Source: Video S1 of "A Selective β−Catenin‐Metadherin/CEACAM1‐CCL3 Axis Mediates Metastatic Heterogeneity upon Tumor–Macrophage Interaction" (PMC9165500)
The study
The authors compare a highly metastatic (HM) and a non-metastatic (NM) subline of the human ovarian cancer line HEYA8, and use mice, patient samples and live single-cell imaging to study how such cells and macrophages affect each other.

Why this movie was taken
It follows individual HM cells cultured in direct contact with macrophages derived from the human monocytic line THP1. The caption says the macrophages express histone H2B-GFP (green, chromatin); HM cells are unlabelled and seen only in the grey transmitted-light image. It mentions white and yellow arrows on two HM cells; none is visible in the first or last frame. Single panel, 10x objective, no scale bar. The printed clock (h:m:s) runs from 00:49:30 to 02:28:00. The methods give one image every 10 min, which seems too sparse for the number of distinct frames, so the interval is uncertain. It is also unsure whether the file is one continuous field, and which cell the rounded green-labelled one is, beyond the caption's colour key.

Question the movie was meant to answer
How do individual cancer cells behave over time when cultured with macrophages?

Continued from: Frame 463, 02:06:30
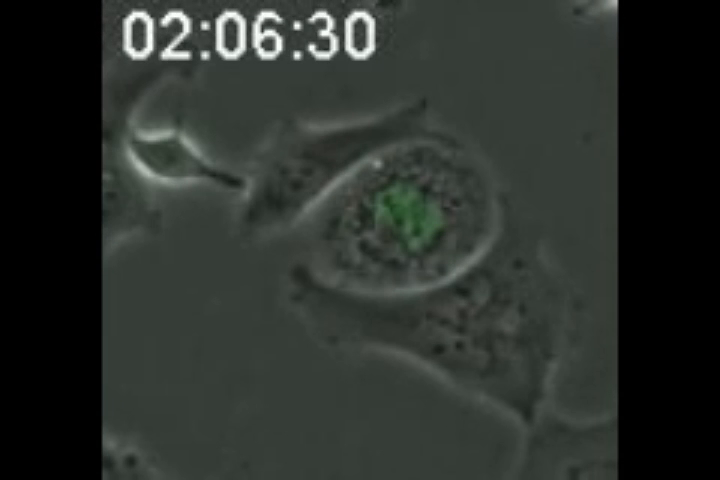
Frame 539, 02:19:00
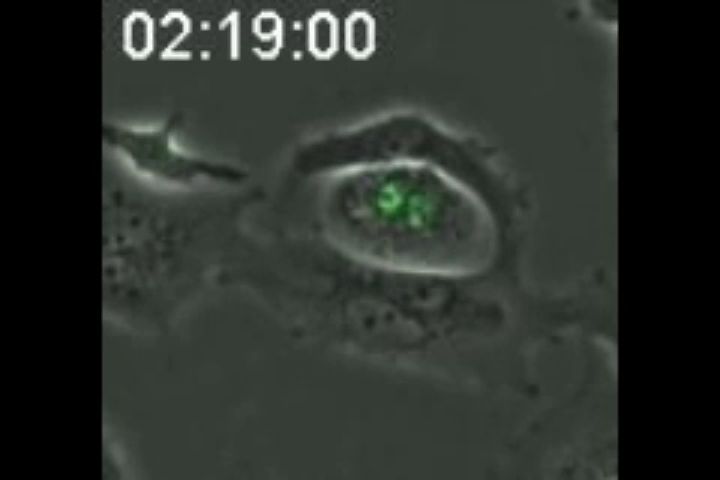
Two cancer cells close around the macrophage. The upper one, presumably a daughter of the first arrowed cell, stretches into a thin crescent along the macrophage's top and far side until its front meets the binucleate HM cell below, which flattens and spreads. The macrophage is first squeezed into a lens, then shortens to a smaller oval with a brighter rim, as actomyosin contraction, compression or adhesion loss would produce. This looks like encirclement, possibly the start of cancer-cell engulfment, but one focal plane cannot show whether membrane covers the macrophage.

Late on, the macrophage's peripheral granules clear, leaving smoother cytoplasm, and its H2B-GFP breaks into brighter patches, one ring-like. This could be chromatin condensation or damage, though squeezing or overlying refractile granules could mimic it.

The lower HM cell now shows its two nuclei clearly, each with nucleoli, in one shared cytoplasm. They travel together as the cell flattens, and no boundary or gap returns between them. Two overlapping motile daughters would be expected to slide apart, so this strengthens failed cytokinesis.

The compact, spiky cell contracts, then re-extends, weakening mitotic rounding. Its faint green-channel signal makes its cancer identity less certain. Another granular cell spreads in from the side.

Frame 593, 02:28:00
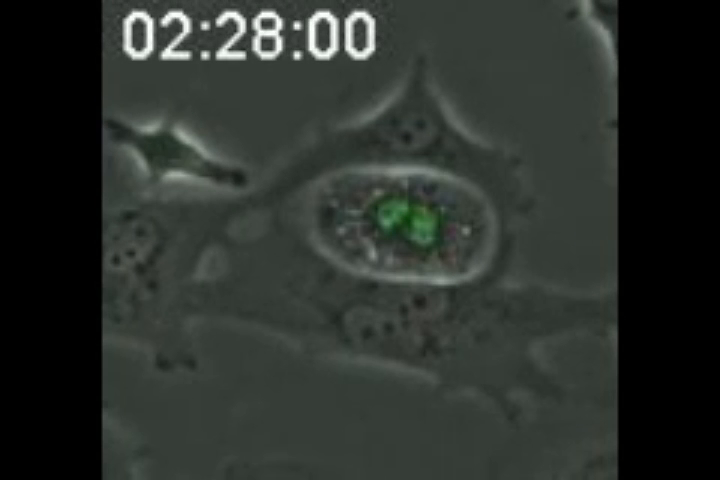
The encircled macrophage survives and recovers, rather than dying or disappearing into a cancer cell. Large, phase-bright vesicles crowd around and over its nucleus early on, peaking near 02:21:00, dwindle to a few beside it, then give way to fine granules spread through the cytoplasm. They could be macropinosomes or phagosomes that shrink and mature, but no captured cancer material is seen entering. Its H2B-GFP settles into two smooth, uncondensed lobes, so the earlier bright patches were probably overlying vesicles. A lobed nucleus or two nuclei could give this pattern.

The upper cancer cell rapidly pulls its crescent into a pointed triangle directed away from the macrophage, and its single nucleus rounds up with clear nucleoli. New outward traction probably relieves the squeeze, as the macrophage widens into a blunt oval. The ring of neighbours then holds steady without tightening, which weakens engulfment, though hidden membrane cover remains possible.

Below, the HM cell still holds two adjacent nuclei in one spread body with no line between them. The mother's cleavage has thus yielded one viable, binucleate and presumably tetraploid cell, while the macrophage beside it is neither killed nor taken up.

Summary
The cancer cells cycle between crawling, contact and mitosis beside one H2B-GFP macrophage, which mostly stays put, and two arrowed HM cells leave mitosis differently. The first, not touching this macrophage, rounds up by 01:10:00, splits near 01:14:00 (the remaining ball has about half the mother's volume) and re-spreads by 01:20:30 as two cells that later stand apart. The second follows the macrophage's border until 01:46:30, contracts, lets go and rounds by 01:48:30, furrows at 01:49:30 and cleaves at 01:50:00. Its daughters re-spread by 01:54:30, but the seam between them vanishes by 01:56:30, leaving one cell with two nuclei to the end. From 02:06:30 this binucleate cell and probably a daughter of the first wrap and squeeze the macrophage. It shows transient vesicles, and at 02:28:00 it lies in a stable ring with smooth, uncondensed chromatin. No killing or uptake is visible. The clock advances 30 seconds per image; if each is really a 10-minute image, the movie spans about 33 hours, which suits these crawling and mitotic speeds better than 98.5 minutes.

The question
Largely answered for these individual cells. HM cells stay motile and viable beside a macrophage: they touch it, slide along it, leave and enter mitosis. One divides into two cells (01:10:00 to 01:27:00). The other becomes binucleate after its cleavage fails (01:49:30 to 01:56:30). The authors' caption agrees, naming the white-arrowed cell a normal division and the yellow-arrowed one becoming polyploid. The cell that failed was the one in long macrophage contact before mitosis, with contact resuming as its daughters re-spread. This is suggestive only: one cell of each kind, no culture without macrophages and no NM comparison mean the movie cannot show that macrophages cause it. DNA content is not measured, and overlapping cells and the uncertain interval limit lineage and speed.

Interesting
1. The daughters' seam disappears about 13 images after furrowing began, roughly two hours at 10 minutes each. Late furrow regression is likeliest, and human hepatocyte organoids regress 0.5 to 2.5 hours after furrowing (PMC11090133); fusion after separation would look alike. Confidence in a binucleate cell is high, in the mechanism low. Membrane, midbody and nuclear reporters in HM cells, with and without macrophages, would decide it.

2. Cancer cells encircle and deform the macrophage (02:06:30 to 02:28:00). This could be contact guidance in a crowded culture or incomplete engulfment. The encirclement is clear; its meaning is uncertain. Labelling both membranes and confocal sectioning would show whether the macrophage is covered, and inert beads of similar size would test simple guidance.

3. The macrophage's H2B-GFP ends as two smooth lobes (02:28:00). It already showed two parts around 01:17:30 to 01:20:30, long before encirclement, so squeezing alone is doubtful; it may hold a lobed nucleus or two nuclei. Its signal is also nearly twice as strong at the end as at the start, perhaps from reporter build-up, though another cell's faint green-channel signal rises too, so a display change is possible. A nuclear-envelope marker with z-stacks would separate these.

